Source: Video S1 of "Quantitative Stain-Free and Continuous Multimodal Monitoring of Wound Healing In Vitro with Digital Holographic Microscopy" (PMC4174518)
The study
The authors test digital holographic microscopy (DHM), a label-free quantitative phase imaging method, for following wound healing in cultured human intestinal epithelial Caco-2 cells. Removing a silicone culture insert leaves a cell-free gap (insert wall 500 µm) between two cell layers.

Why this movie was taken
It shows both sides of one gap in a single dish with shared medium. Left: cells treated with mitomycin c, a cell cycle inhibitor. Right: cells treated with epidermal growth factor (EGF). No stain is used; grey level is phase contrast, which depends on cell thickness and refractive index (brighter means more optical path delay). Outlines come from CellProfiler segmentation, yellow on the left and green on the right; a segment need not be one cell. Objective 10x. Holograms were recorded every 30 min for 40 h; no clock or scale bar is visible in the frames supplied, and the movie's exact frame interval is not stated.

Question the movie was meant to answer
How do the cell-covered area and the appearance of the cells on each side of the gap change over time, and do the two sides differ?

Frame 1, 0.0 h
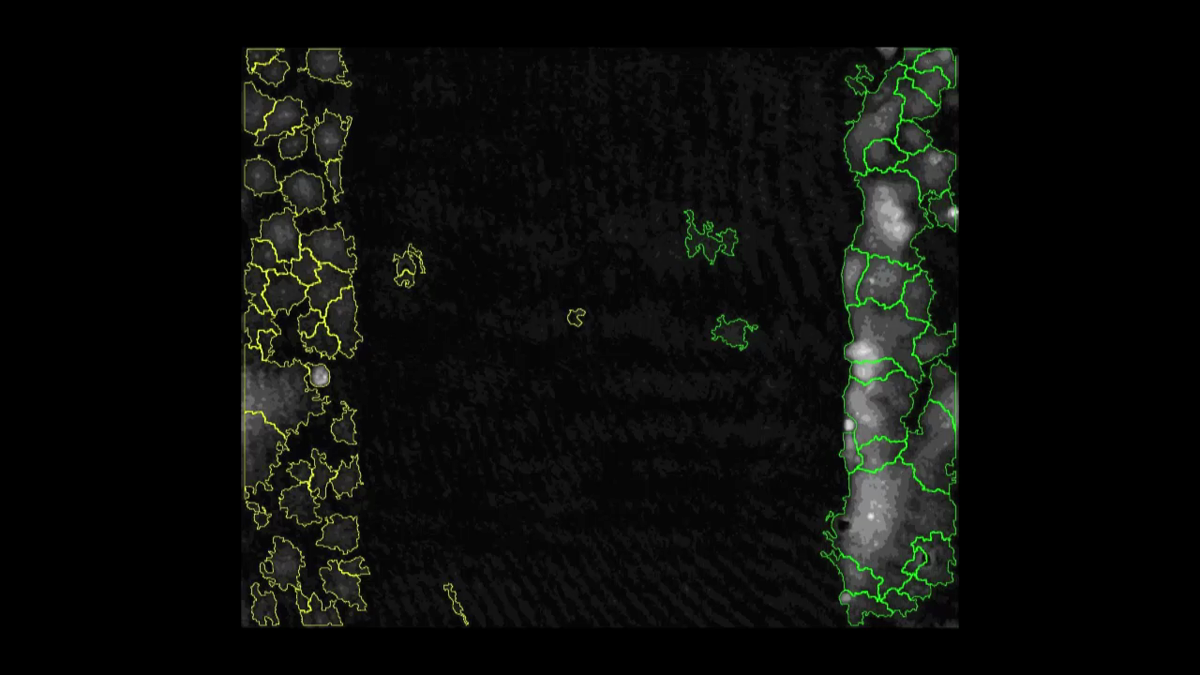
Two sheets of Caco-2 intestinal epithelium face each other across bare substrate and have not yet begun to close it. Such cells normally hold together through E-cadherin junctions. In epithelia generally, a newly freed edge lets front cells extend lamellipodia and pull followers along, while division adds cells behind them. The experiment tries to separate these contributions: mitomycin c crosslinks DNA and blocks replication, whereas EGF acts through its receptor to promote both motility and proliferation, largely via ERK and PI3K signalling. Mitomycin is not a pure division block, though: in corneal epithelial cells it also lowers migration and adhesion (PMC6761181).

Both margins still follow the straight insert wall, with no broad protrusions. The outlined patches within the gap carry almost no phase signal, so they are probably segmented background rather than cells.

The two populations already differ. Mitomycin-treated cells are mostly thin and low in phase, with spaces between many of them, apart from one thicker cluster and a small, rounded cell. EGF-treated cells form a more continuous, optically thicker band with tall mounds at the margin, probably crowded or piled cells. Earlier treatment or unequal seeding could explain this, so later advance must be judged against unequal starts. The few compact, bright bodies could be mitotic, dying or loosely attached cells.

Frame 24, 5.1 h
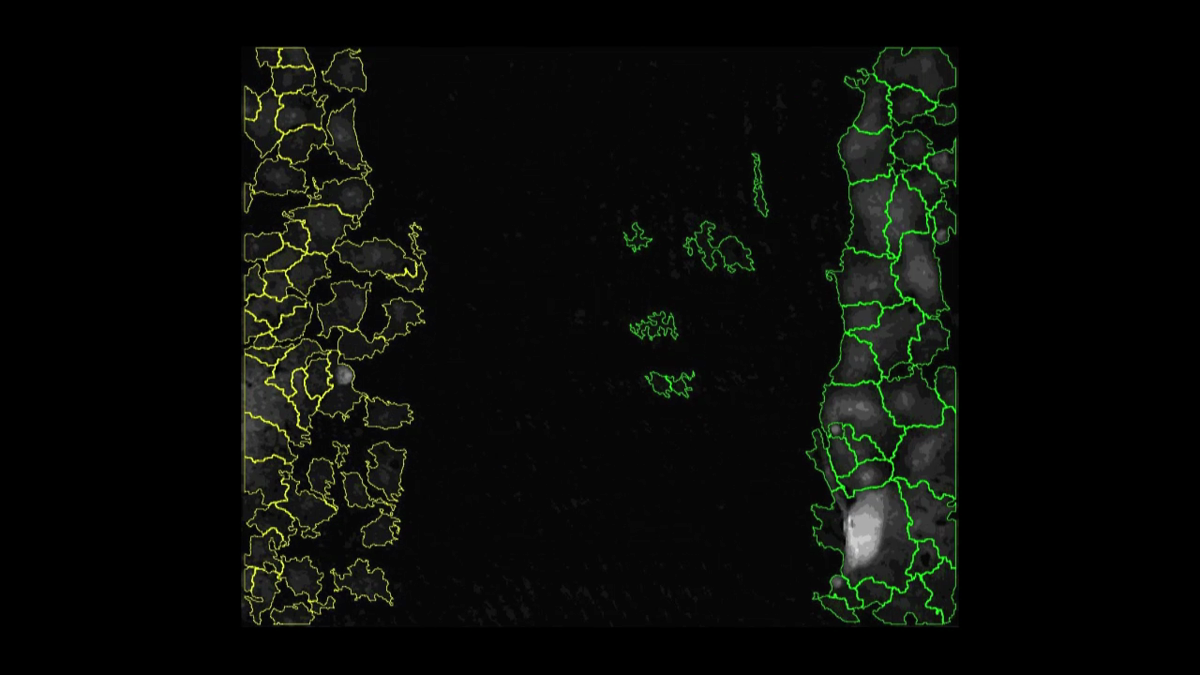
Both sheets have begun moving into the gap by migrating and spreading, and the mitomycin-treated side leads so far. Its mid-margin cells push forward from about 1.8 h, reaching roughly 65 µm by 5.1 h if the gap began at 500 µm. Spaces open around several of them, suggesting weak cell-cell cohesion. Blocked replication does not prevent this, since crawling uses existing actin and adhesions. One lower cell rounds up at 2.9 h and is a single flat cell again by 3.4 h, so it did not visibly divide. The rounded cell is carried forward with its neighbours; lasting 5 h, it is unlikely to be in normal mitosis.

The EGF-treated front advances less, about 30 µm at most, and stays mostly continuous. Most mounds level out, probably as crowded cells spread, though rescaled grey levels exaggerate the final dimming. In one, a compact tall body gives way to two small lobes at 3.4 h and flattens by 4.9 h, which fits division or a collapsing mound. Another tall body appears in mid-layer at 4.9 h. One margin cell stretches along the edge by 1.8 h and later shortens. Near it, a broad thick patch condenses after 3.4 h into a compact, very bright mass, perhaps by actomyosin contraction or partial detachment. EGF has shown no clear speed advantage yet, but unequal starting density confounds the comparison.

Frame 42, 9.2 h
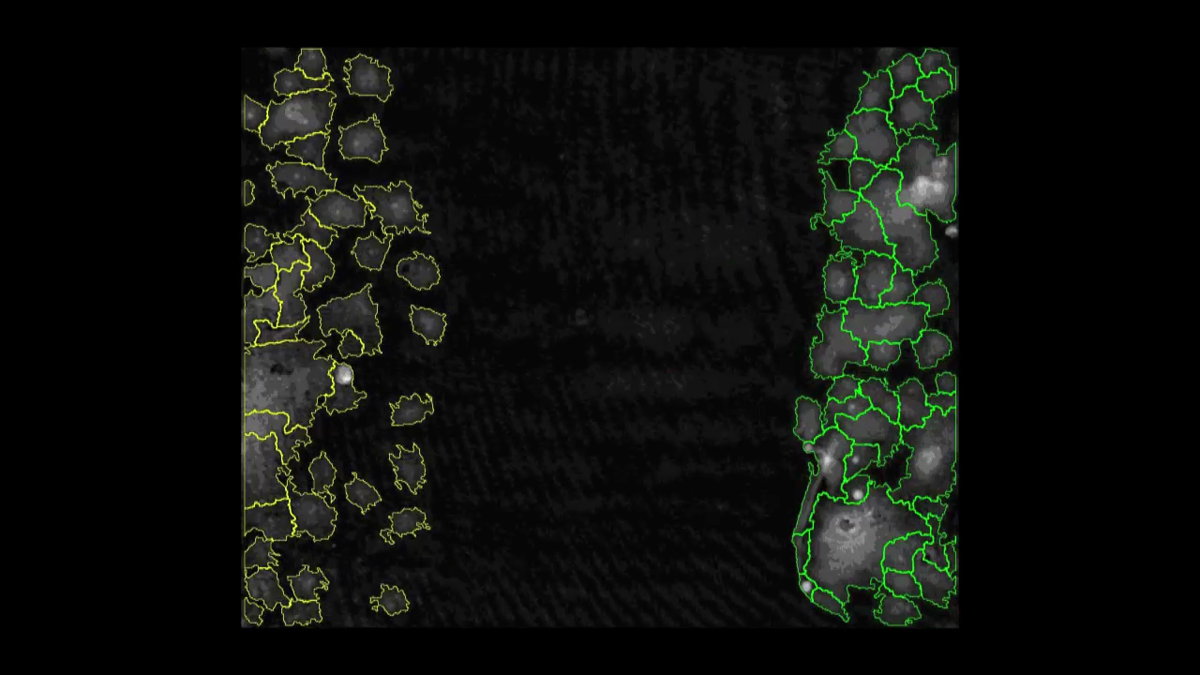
The mitomycin-treated front is now moving as single cells rather than as a sheet. From about 6.5 h, leading cells separate from their followers, and by 9.2 h many stand alone on bare substrate, the foremost only some 20 µm farther on. Crawling thus continues without division, but nothing visible fills in behind; probably E-cadherin contacts are too sparse to pull followers along. The rounded cell has stayed put, so it is not travelling with the front.

The EGF-treated layer probably adds a cell. The tall body in mid-layer at 5.1 h is replaced by 5.6 h by two separate tall ovals on either side of its position, which flatten into the layer by 6.5 h; rounding, splitting and respreading in about 1.5 h fit division well, though no DNA is seen. The margin advances 20–30 µm and remains mostly joined, though a cleft crosses the band from about 7.8 h. The compact mass near the edge re-spreads from about 7.2 h into a broad, lower patch, so its rounding was reversible, favouring contraction and relaxation over terminal detachment. The slender margin cell shortens, then stretches alongside it again. Deeper in, another broad patch thickens into paired bright lobes by 9.2 h. The general brightening, background included, probably reflects grey-level rescaling rather than growth.

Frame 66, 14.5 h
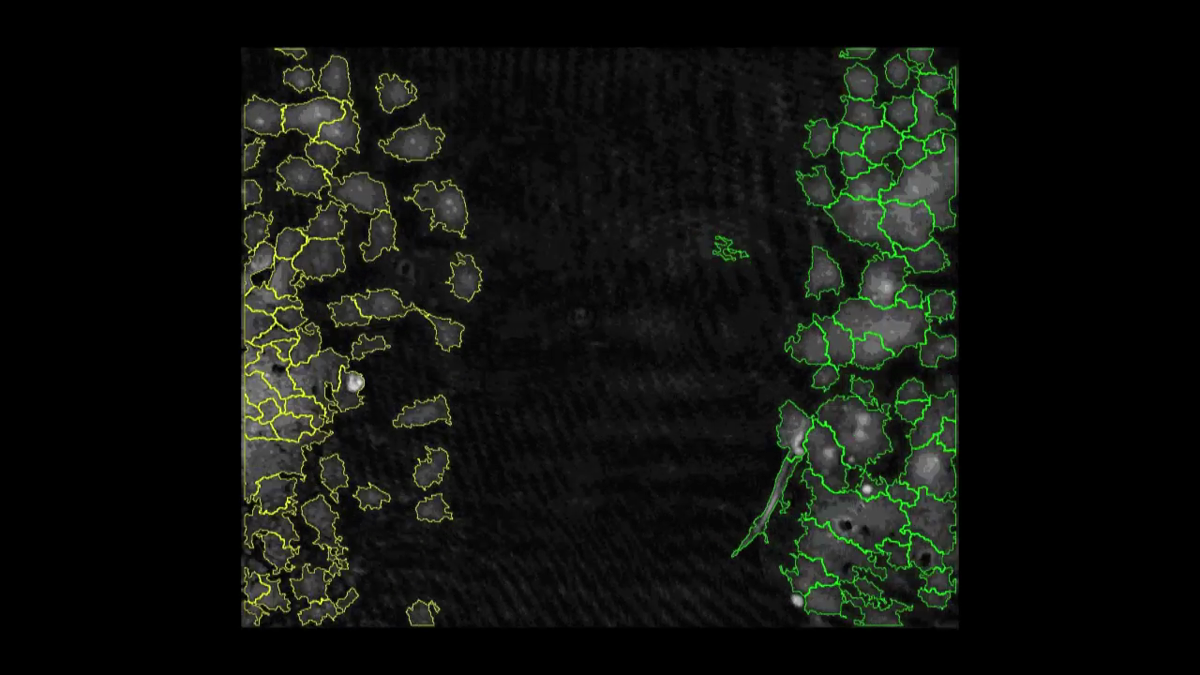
The mitomycin-treated cells keep crawling as loosely connected individuals: two cells near the front each advance roughly 50 µm in 5.3 h, while others lower along the edge move about half that. One stretches on a thin trailing strand toward its follower, probably a retraction fibre or a persisting adhesion. The thick cluster behind is cut into more segments, but visible cell division does not accompany this, so it is probably segmentation.

The EGF-treated sheet sends out a broad, very thin lamella. The thick, outlined margin gains 20–30 µm at most and hardly moves lower down, but from 13.6 to 14.5 h a faint convex rim spreads there some 40 µm beyond it, too thin for the outlines to include. The slender cell swings its upper end into the gap by 10.1 h, frees its lower end by 11.8 h, then by 12.7 h contacts a margin cell with its upper end and points the other way, its tip about 60 µm ahead of the thick margin by 14.5 h. This suggests rapid adhesion turnover. Beside the slender cell, one elongated tall lobe at 14.1 h is two at 14.5 h, again fitting division. Other thick lobes and the lower patch flatten while another mound brightens briefly, so cells probably still exchange height for area. The isolated mid-gap outline is probably background, not an escaped cell.

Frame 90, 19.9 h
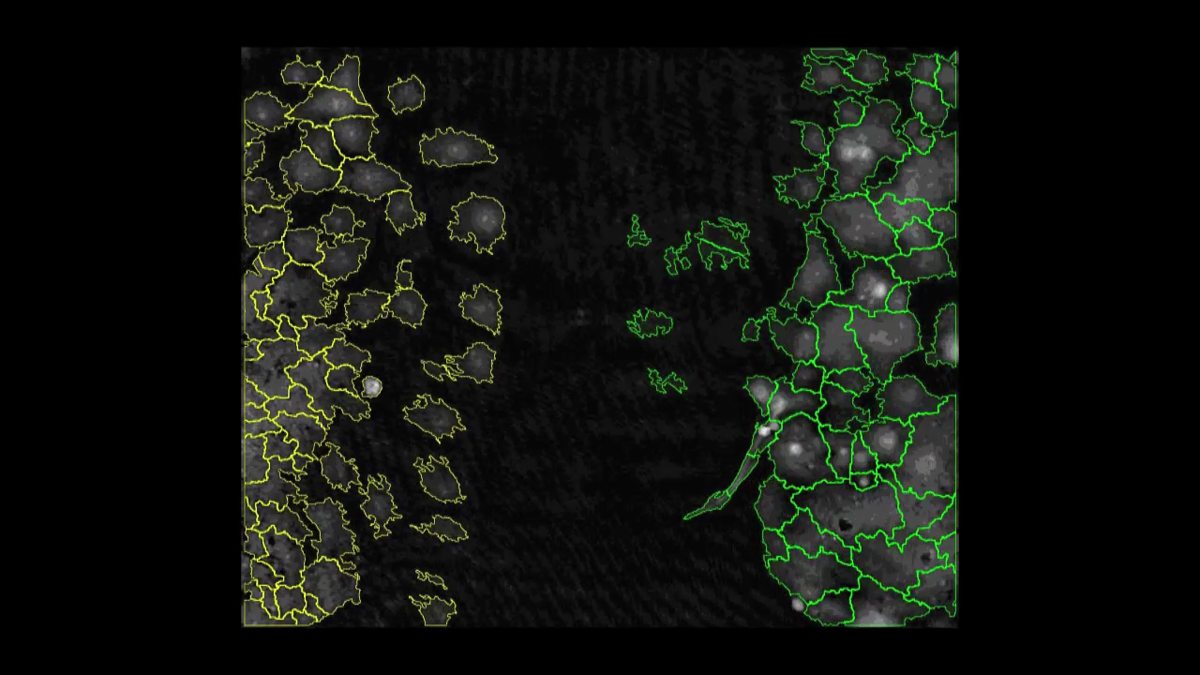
The EGF-treated sheet fills the lamella it had already laid down. The outer edge of the lower thin rim stays almost where it was at 14.5 h, while thicker, outlined cell material moves roughly 35–40 µm forward into it, giving a smooth, convex front by 18–20 h; lamellipodia seem to go first and cell bodies to follow with neighbours joined. Lamellipodial crawling at convex edges is known in other epithelia (PMC12527913). The uppermost front also gains about 35 µm, and the cleft partly fills. The slender cell's free tip reaches about 50 µm farther while its other end keeps its margin contact.

This layer probably also proliferates, as EGF would favour. An upper cell is compact and round by 18.3 h, becomes two round bodies by 19.0 h, and these flatten; a cell beside it follows, single at 19.4 h and paired at 19.9 h. Rounding followed by splitting fits mitosis well. In mid-layer, a broad patch thickens from 15.4 h, forms two lobes at 16.3 h, then flattens, which could be another division or a contraction.

Mitomycin-treated leaders still crawl singly, upper ones 30–40 µm, lower ones only 10–15 µm. The trailing strand is gone by 15.4 h, favouring a retraction fibre. Followers spread and close many spaces without comparable rounding or splitting. The growing mid-gap outlines remain probable background and would inflate EGF-side area.

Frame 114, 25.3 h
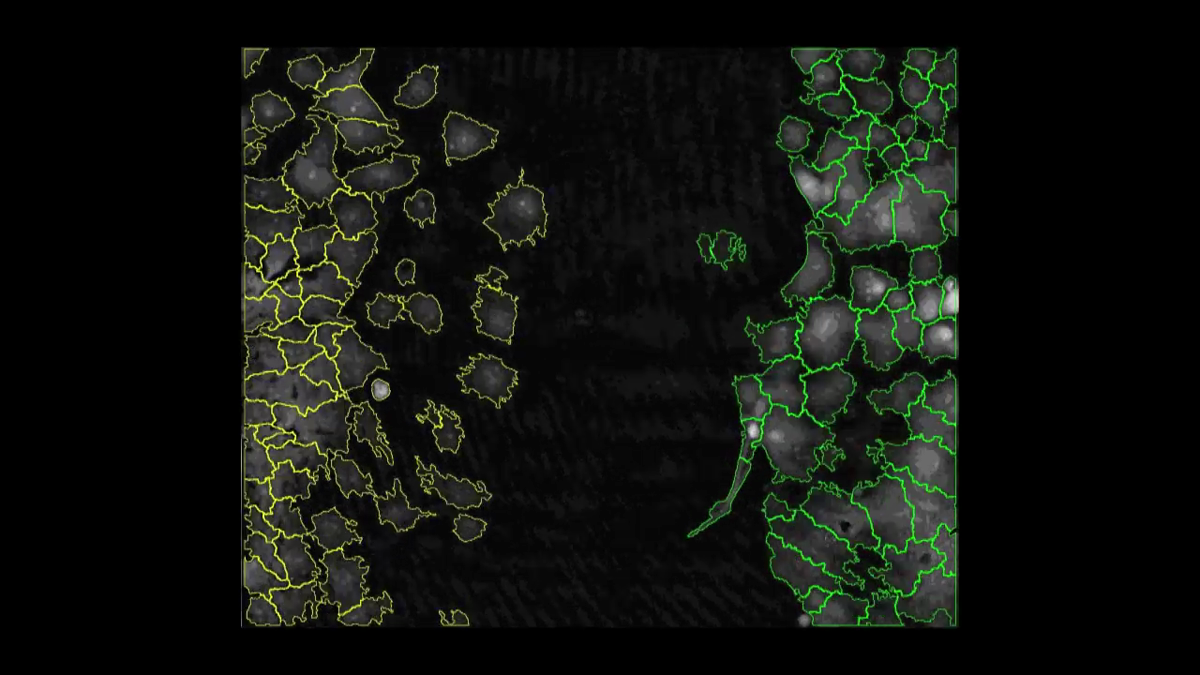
The EGF-treated sheet is rearranging more than advancing, and its cohesion loosens locally. Its convex lower front stalls, while a cell-free space opens behind the margin cells beside the slender cell and the cleft widens again, so the earlier filling did not last. These margin cells shift outward by about 10–20 µm; probably their pull, with weak junctions behind, opens the space. The slender cell's tip barely gains ground, although its other end keeps contact.

In mid-layer, a broad patch shows bright lobes at 22.6 h, then lowers and separates into outlined parts, fitting contraction or an unproven division. At the field's outer edge, one tall body at 24.8 h gives way at 25.3 h to a cluster of compact, tall cells; one may have divided, or others may have crowded in.

Among mitomycin-treated cells, one upper leader crawls about 40 µm, most others 15–30 µm. Followers spread into a more continuous layer without visible division, so this side closes space by migration and flattening. The mid-gap outlines vanish and reappear, strengthening the background reading.

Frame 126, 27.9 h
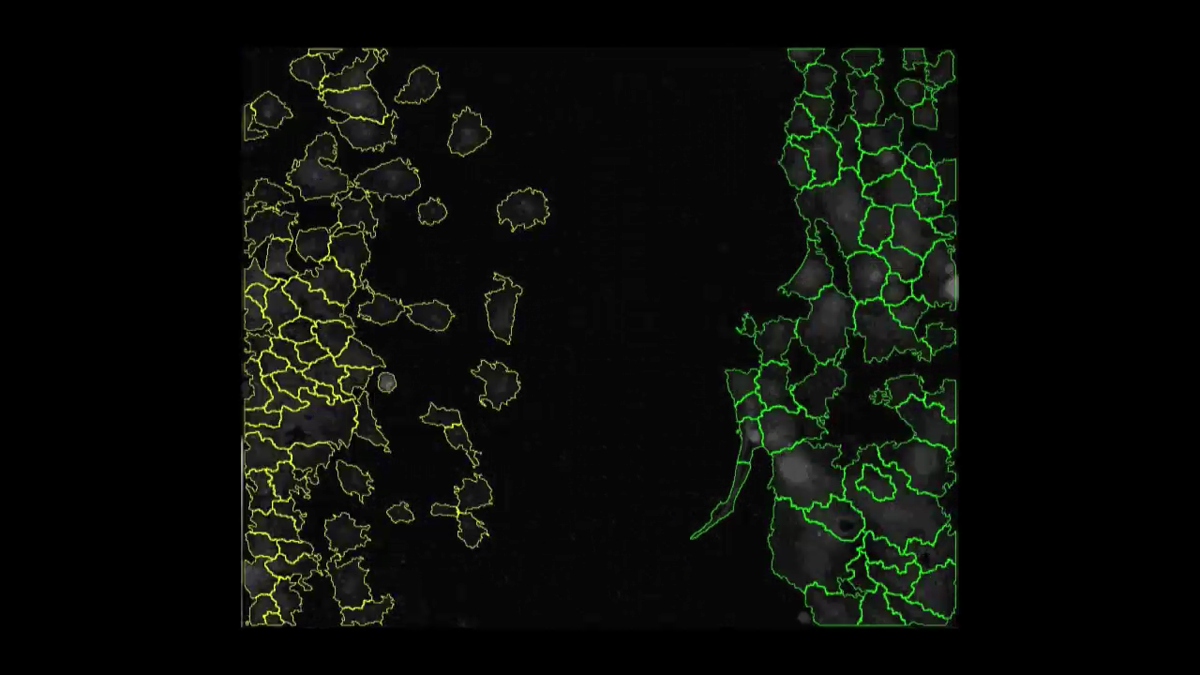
The EGF-treated sheet is repairing its internal breaks rather than advancing. By 27.5 h, cells above the upper cleft have spread down against their neighbours, leaving only a narrow slit behind a margin cell. A broad lower patch has also spread up to meet the cells beside the slender one, closing the near-margin part of the space that had opened there; its deeper part remains. Probably lamellipodia bridge these breaks and contacts re-form, so the lost cohesion is partly reversible. In the lower layer a tight pair of tall lobes stands out at 26.4–26.6 h and is flat by 27.0 h; it resembles a dividing cell, but no single rounded precursor is seen. The thick upper patch flattens after 26.6 h, and one tall cell at the outer edge lowers by 26.1 h, consistent with height being exchanged for area. The final dimming of everything is grey-level rescaling, not thinning. The convex front and the slender cell's tip barely move.

Mitomycin-treated leaders also slow, moving about 5–20 µm, still singly. One lower follower shrinks its footprint, while a pair stretches yet stays linked by a narrow contact. The rounded cell shifts about 10 µm. No division is evident on this side.

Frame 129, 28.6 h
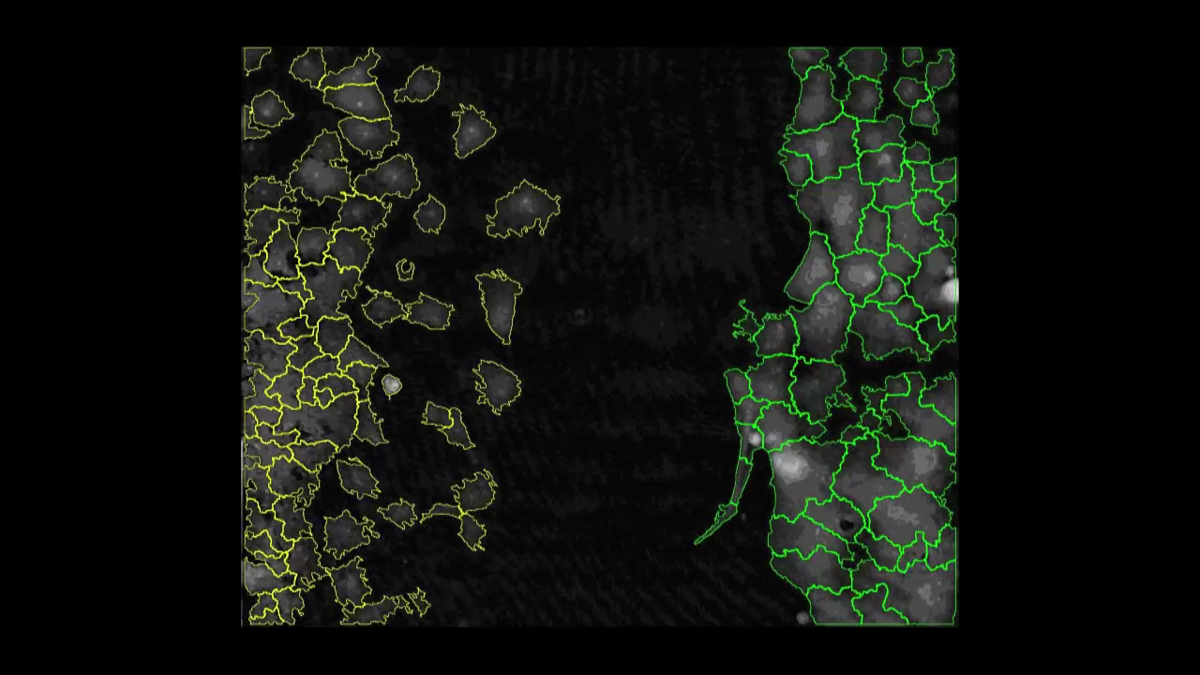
The EGF-treated sheet keeps resealing its internal breaks while its free front barely moves. The narrow slit behind the upper margin cell is gone, and that cell now abuts its neighbours along its inner side. Around the deeper space beside the slender cell, cells on both sides reach toward each other with ragged edges, narrowing it, though dark substrate remains there and in the cleft above. Lamellipodia probably meet and rebuild E-cadherin contacts, but a brighter grey scale also pulls thin edges into the outlines, so the gain in area is overstated. The slender cell's tip holds its position.

Among mitomycin-treated cells, one lower leader retracts its slender tail despite the brighter display, fitting rear release during crawling. The foremost upper cell appears broader, probably partly by spreading, and the rounded cell shifts a few micrometres. No division is evident. Cells and background brighten together at 28.6 h after no change through 28.4 h, supporting grey-level rescaling rather than thickening.

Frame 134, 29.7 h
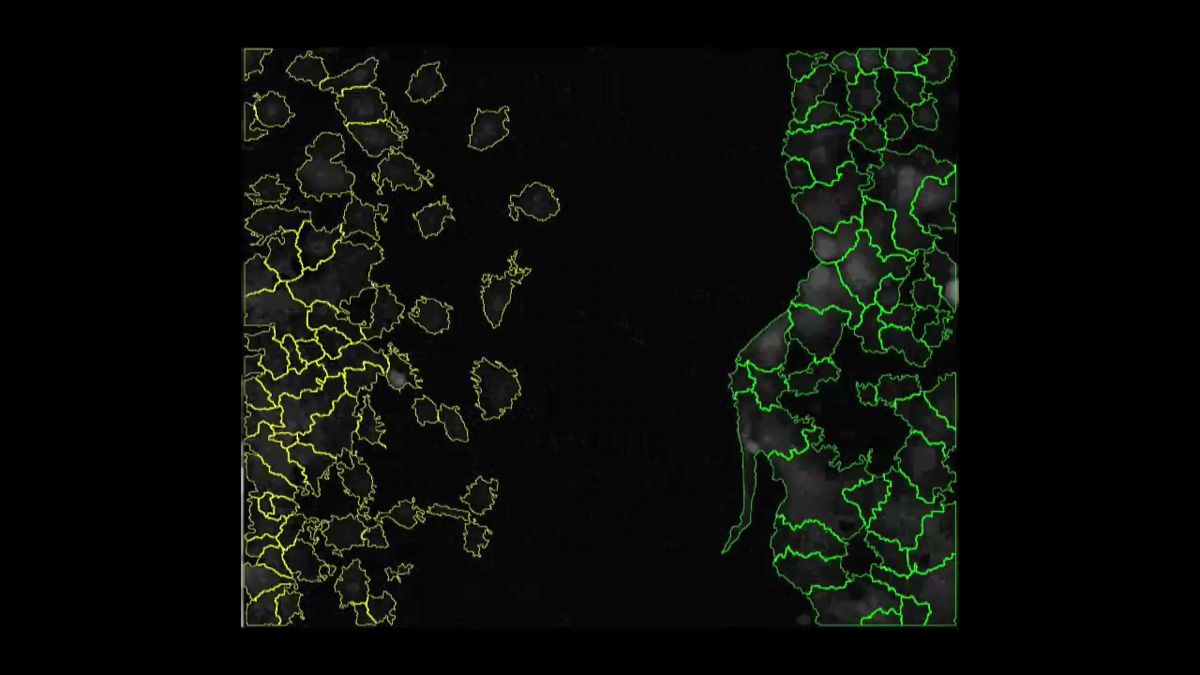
The EGF-treated sheet straightens its front while losing cohesion behind it. Between 29.5 and 29.7 h, a margin cell stretches across the notch between the upper front and the cells near the slender one, replacing a ragged corner with a taut, smooth edge; this could reflect tension along a marginal actin cable or lamellipodial spreading. The slender cell swings its tip roughly 25–30 µm back toward the sheet while its other end stays attached, so this tip has lost ground.

The space behind these margin cells looks wider and joins the cleft, so the recent resealing appears fragile, although the much darker display hides thin cell material and exaggerates the opening. The tall mound beside the slender cell flattens by 29.1 h, before that dimming, so its loss of height is genuine.

The foremost mitomycin-treated leader crawls about 10 µm; another withdraws its lower tail while extending a ragged protrusion from its opposite end, fitting repolarisation. The rounded cell gains a ragged outline, possibly from spreading or an underlying cell.

